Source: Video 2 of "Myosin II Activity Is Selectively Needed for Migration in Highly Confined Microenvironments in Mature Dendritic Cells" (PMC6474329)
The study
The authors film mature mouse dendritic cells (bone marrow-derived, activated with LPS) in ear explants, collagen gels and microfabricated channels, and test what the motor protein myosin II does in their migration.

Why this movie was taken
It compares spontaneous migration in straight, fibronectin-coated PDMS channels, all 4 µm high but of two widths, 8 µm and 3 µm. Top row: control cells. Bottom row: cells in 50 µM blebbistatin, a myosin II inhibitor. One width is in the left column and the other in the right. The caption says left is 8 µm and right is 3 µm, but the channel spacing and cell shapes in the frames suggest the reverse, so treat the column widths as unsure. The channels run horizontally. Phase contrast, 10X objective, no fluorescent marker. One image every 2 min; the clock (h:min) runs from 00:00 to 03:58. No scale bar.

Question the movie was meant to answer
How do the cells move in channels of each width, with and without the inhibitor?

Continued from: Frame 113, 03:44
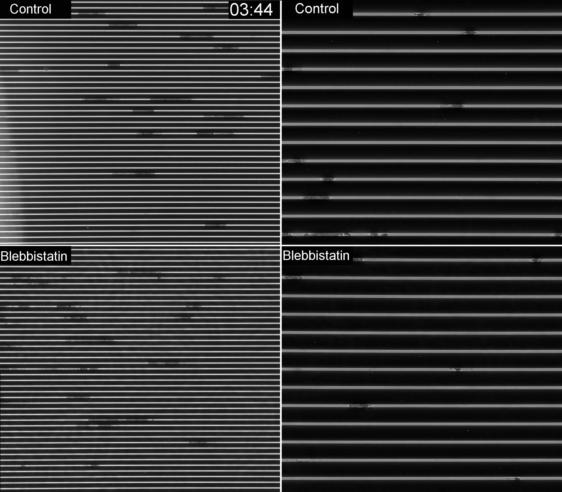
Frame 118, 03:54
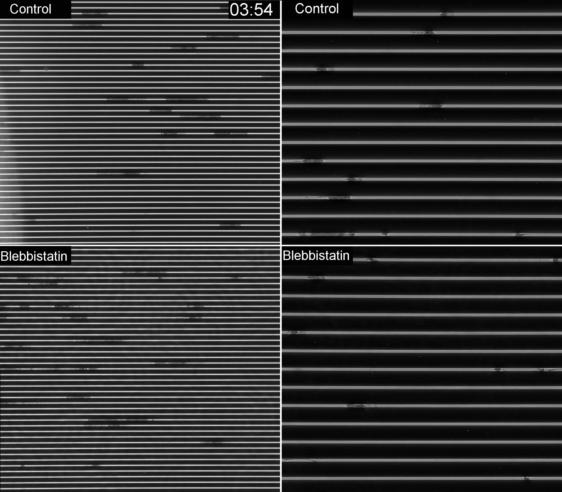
Working myosin II still gives squeezed cells their speed, and retreat can be as vigorous as advance. In the close-set channels, the fastest control travels back toward the entry by nearly two body lengths in 10 min, and another retreats by over one, while a short forward mover covers about two of its own lengths. Their lengths change little, so front and rear stay coupled in either direction. Two inhibited cells match the slower forward controls, but the best reaches only about 40% of the fastest control's distance and most barely move.

In the wide channels, the best inhibited cell essentially equals the two fastest controls, both retreating. Another inhibited cell enters from the far end and runs toward it. In a crowded control channel, bodies meet around 03:48-03:50, then one emerges forward; contact-triggered repolarisation is plausible, but identities are lost in the overlap. The costs of inhibition thus remain clearest under tight confinement.

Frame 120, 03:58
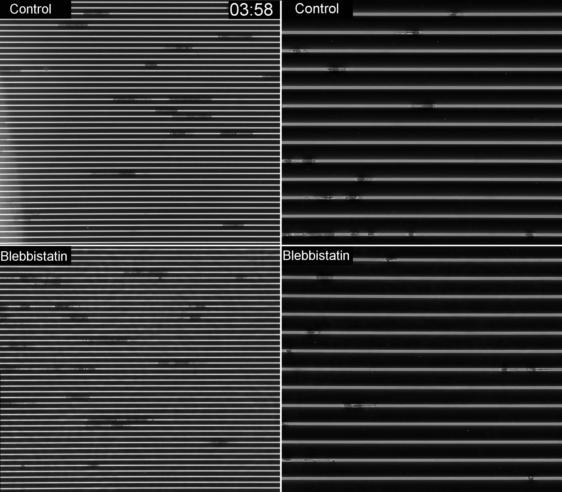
Contractile cells finish as they began, faster than inhibited cells wherever they are squeezed. In 4 min, the best close-set controls cover about half a body length backward or one short body length forward, keeping their lengths. Inhibited cells there reach at most about half of that, and many barely move. One of them shortens as its rear outpaces its front, so some retraction persists.

In the wide channels, a control is fastest, but the two best inhibited cells make about two-thirds of its distance and outpace most other controls. Two inhibited cells, one from the far end, keep converging, while another stays put. Two compact control bodies each split into parts that separate, most simply touching cells parting.

Over four hours, motility and polarity switching survive inhibition, probably powered by actin assembly. Myosin II matters most for speed under tight confinement. How it acts is open: many slow cells keep their length, so front and rear are slowed together, and the nucleus is not visible. In immature dendritic cells, blebbistatin slowed migration without changing how often cells passed a 2 µm constriction (PMC4796365), so a blocked nucleus need not be the cause. This reading takes the close-set channels as 3 µm, as cell shapes and strip widths suggest.

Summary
Mature dendritic cells crawl along adhesive channels by coupling frontal protrusion, probably actin-driven, to rear retraction, which myosin II contractility normally assists. At 00:00 cells in the close-set channels, probably the 3 µm ones, are already stretched lengthwise; those in wider channels are compact. From 00:22 close-set controls glide at nearly constant length, so rear keeps pace with front. One covers more than four body lengths between 01:42 and 01:54, and about fourteen leave at the far end. No inhibited close-set cell does: most creep or stall, usually without stretching, and most remain in the entry-side half. One stays almost in place from 01:18 to 03:58.

In wide channels, inhibited cells run fast: a newcomer outruns every other cell around 02:02-02:20, and another matches the fastest control by 03:12. At least six cells of each treatment leave at the far end. Reversals occur in both treatments, notably an inhibited wide-channel runner at about 03:14, an inhibited close-set cell at about 02:56 and a control at about 03:22. Polarity switching and some tail shortening therefore persist under the drug.

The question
Largely yes, for this field. Under tight confinement, controls advance steadily or reverse vigorously, whereas typical inhibited cells move at roughly a quarter of the control speed (median over 10-min windows); the best usually reach a quarter to three-quarters of the fastest control's distance (compare 01:18, 02:08 and 03:44). In wide channels the two medians are nearly equal, and both treatments include fast, slow and reversing cells (02:08-02:30, 03:12, 03:54). Myosin II activity thus matters more as confinement increases. In immature dendritic cells, blebbistatin also slowed migration in 7 µm channels (PMC4796365), so the wide-channel tolerance may depend on maturation. The limits are few wide-channel cells, one field per condition and lost identities. The width effect also depends on the close-set channels being 3 µm, which cell shape and strip width support but the caption contradicts.

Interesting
1. Cells reverse without visible barriers, even when inhibited (02:56 close-set, 03:14 wide). Polarity may switch intrinsically, without full contractility. The reversals are clear; the mechanism is a guess. Image Lifeact and a myosin II reporter in controls, and Lifeact in myosin II-deficient cells, through reversals.

2. Cells that meet sometimes stall, drift together or part in opposite directions (an inhibited file of probably three cells that forms from 00:35 and breaks up at about 02:38 and 03:26; control follower 03:22-03:24). Contact may reset polarity or adhesion may couple cells. Confidence is low because spontaneous reversals are common. Compare reversal rates after contact with those of solitary cells, using sparse labelling and inert beads as obstacles.

3. Inhibited close-set cells vary widely: some barely move while the best reach about three-quarters of the fastest control's distance (03:44). Slow ones often keep their length, so a stuck rear alone does not explain them; overall propulsion, adhesion, nuclear size or drug exposure could differ. The variation is clear, its cause unknown. Label nuclei and actin, measure cell volume, and repeat with drug washout and myosin IIA knockout on fibronectin or a non-adhesive coating.

